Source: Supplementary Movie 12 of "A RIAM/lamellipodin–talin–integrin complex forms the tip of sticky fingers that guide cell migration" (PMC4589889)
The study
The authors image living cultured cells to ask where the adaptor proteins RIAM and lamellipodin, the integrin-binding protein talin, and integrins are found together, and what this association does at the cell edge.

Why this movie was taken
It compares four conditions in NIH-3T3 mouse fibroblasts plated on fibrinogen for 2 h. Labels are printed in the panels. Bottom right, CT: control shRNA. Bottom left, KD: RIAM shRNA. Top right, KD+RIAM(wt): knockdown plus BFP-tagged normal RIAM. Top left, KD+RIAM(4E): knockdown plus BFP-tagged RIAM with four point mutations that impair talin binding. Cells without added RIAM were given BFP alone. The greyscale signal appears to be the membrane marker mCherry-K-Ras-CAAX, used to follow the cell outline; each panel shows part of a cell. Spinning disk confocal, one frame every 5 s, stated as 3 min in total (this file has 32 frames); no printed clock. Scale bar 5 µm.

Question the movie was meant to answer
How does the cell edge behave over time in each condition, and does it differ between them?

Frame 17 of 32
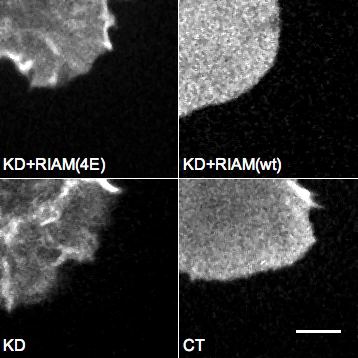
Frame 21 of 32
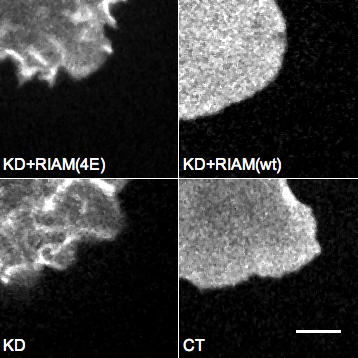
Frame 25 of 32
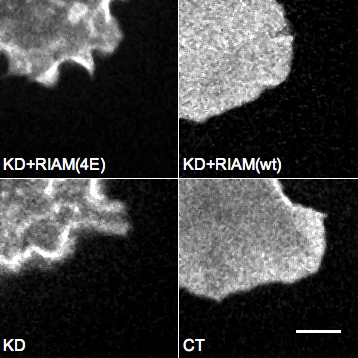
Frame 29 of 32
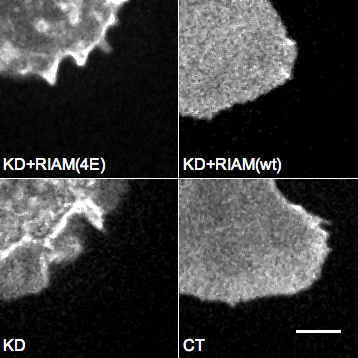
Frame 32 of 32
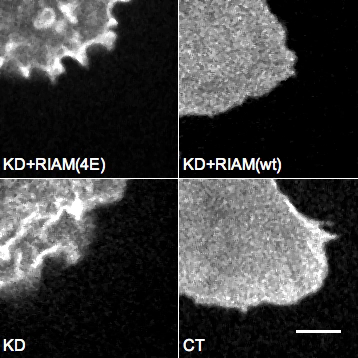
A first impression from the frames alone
The control flank that collapses stays collapsed, whereas RIAM-deficient edges re-protrude within tens of seconds. Seen: from frame 14 the control's upper flank folds, draws in quickly, then slows and almost stops by about frames 28-32 as a smooth concave arc with a thin bright rim. Its uppermost part does not visibly re-protrude for about 90 s, although the edge just below it refills. The wild-type rescue's upper flank also slips back at frames 26-32 without restarting. In the 4E cell bays refill in about 20 s, and in the knockdown cell new sheets emerge from collapsed ridges. Inference: RIAM-talin binding may make edge state persistent in both directions (protruding stays protruding, retracted stays retracted), and so support front-side polarity, rather than simply reducing retraction. The slowing into an arc fits a contractile margin relaxing between anchors. This extends the notes' anchorage reading and is a guess from one cell per condition.

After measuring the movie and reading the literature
One control flank retracts; RIAM effect not shown
One side of one control cell drew back for about 85 seconds and had barely begun to move out again when the movie ended; the two deep retractions in the one knockdown cell refilled sooner, but a talin-binding-mutant cell had a similar slow flank retraction, so the movie cannot show that RIAM keeps retracted edges retracted.

The comparison cannot be tested properly here: there is one cell per condition, only four deep retractions (control 1, wild-type rescue 0, 4E 1, knockdown 2), and at most 25 s of film after the control one stops.

A migrating fibroblast must keep its front advancing and respond where the edge gives way. The first reader saw a control flank collapse and stay down while edges without RIAM-talin binding re-extended, and proposed that this binding makes both states persistent.

The collapse is real. The flank withdraws about 5 µm over 85 s from frame 12, fast and then slowing, leaving a concave arc. Several thresholds agree, so brightness changes do not cause it.

"Stays collapsed" overstates it. For most of that time the flank is still moving inward. After it stops it moves outward by about 0.3 µm in 15 s, above jitter of 0.08 µm, although the arc straightening may contribute and another measure catches little of it.

Some evidence favours the contrast. None of 7 deep control rays regains half its loss, though none has 30 s of follow-up. Both deep knockdown events recover, one with 35 s of follow-up. The control retraction is the longest, and its restarts after 1 µm reversals are slower. Taking all vacated area, the control re-covers least.

Other evidence opposes it. The 4E mutant, which tests talin binding directly, has its own flank that retracts 3.6 µm over 55 s, slowing into a bright concave rim. It recovers 0.31 µm in the first 15 s, against the control's 0.29, and about 35% in all. In the wild-type rescue, 2 of 4 shallow retractions refill fully and the other 2 are unfinished at the last frame. A stretch of control edge below the flank refills at once.

The clearer difference among these four cells is how long protrusion lasts: most of the control and over half of the wild-type edge advances to the end of the film, while 4E and knockdown edges reverse after 25-45 s. The paper plots the consequence as net area gain, measured on actively protruding edge (Fig. 8c). Weak adhesion gives unsteady edges in keratocytes and after Nudel depletion.

My reading is an ordinary retraction caught almost to its stop. Its cause is untested, as no adhesion or myosin label is present, and no other movie opened has the needed cells. That talin binding by RIAM keeps retracted edges retracted is not supported; whether RIAM itself slows restart needs many cells and longer films.

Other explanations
1. RIAM-talin binding stabilises protruding and retracted states alike (the reader's idea). For: 0 of 7 deep CT rays recover, 2 of 2 deep KD events do; longer CT duration and 1 µm restart latency; velocity autocorrelation at 25 s 0.31-0.43 CT against about -0.2 to -0.3 in 4E and KD, though continuous protrusion dominates this and WT is only 0.08-0.11. Against: the 4E flank, the exact talin-binding mutant, starts back at the control's pace; 2 of 2 evaluable WT shallow events refill; CT is censored. Probability 0.07.
2. The flank becomes a contractile side as this cell steers downward. For: the lower edge advances while the flank draws in. Against: late outward turn, fading rim; no myosin or RhoA reporter. Does not need RIAM; overlaps the best explanation. Probability about 0.25 as a description of this flank.
3. Display or focus artefact. For: frame-to-frame brightness changes. Against: same displacement under fixed and relative thresholds. Probability 0.02.
4. Geometry: the flank is at the panel edge, so sideways sliding or arc straightening may produce the late outward turn (rows 1-20 and 25-30 move oppositely). If so, my evidence for re-advance weakens and the arc is simply resting for the last 15-25 s. Probability about 0.3 as a contributor.

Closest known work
Nearest: PMC4589889 (source, opened): same cells; RIAM or talin-binding loss reduces net protrusion. This covers the part of the contrast that survives.
PMC3086868 (passages opened): keratocytes at low adhesion have more variable protrusion and retraction rates, persistent at intermediate adhesion. Same principle that adhesion steadies both; different cells, and substrate adhesivity rather than RIAM-talin.
PMC2684528 (passages opened): Nudel depletion weakens nascent adhesions; protrusions retract within minutes. Different protein; no persistence of retracted states in passages read.
PMC4766498 (passages opened): Rho GTPases in REF52 protrusion and retraction; no RIAM in passages read.
PMC12871151 (passages opened): enforced RIAM-talin binding speeds adhesion turnover and raises traction; no edge-state timing in passages read.
PMC8942371: search abstract only.
The paper's reference 23 was not found.
Left as new: nothing supported; RIAM-talin lengthening retracted states is an untested idea.

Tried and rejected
Segmentation threshold 20 leaks into background; dropped. Polar velocity maps, zigzag episodes at 0.5 and 1.0 µm, Kaplan-Meier of vacated pixels, event counts. Rays and pixels are not independent, so no p-values. Excluding the CT flank from the vacated-area comparison is post hoc; without exclusion CT recovers least at 90 s (0.81 not re-covered). Velocity autocorrelation reflects steady protrusion. Rim brightness as a contractile margin: fades, no myosin label. One-exponential fits poor for KD; CT tau 34 s (rows 1-8) or 60 s (rows 1-21). Display artefact rejected. My first draft called the contrast 'not real'; the depth-matched count with KD made that too strong.

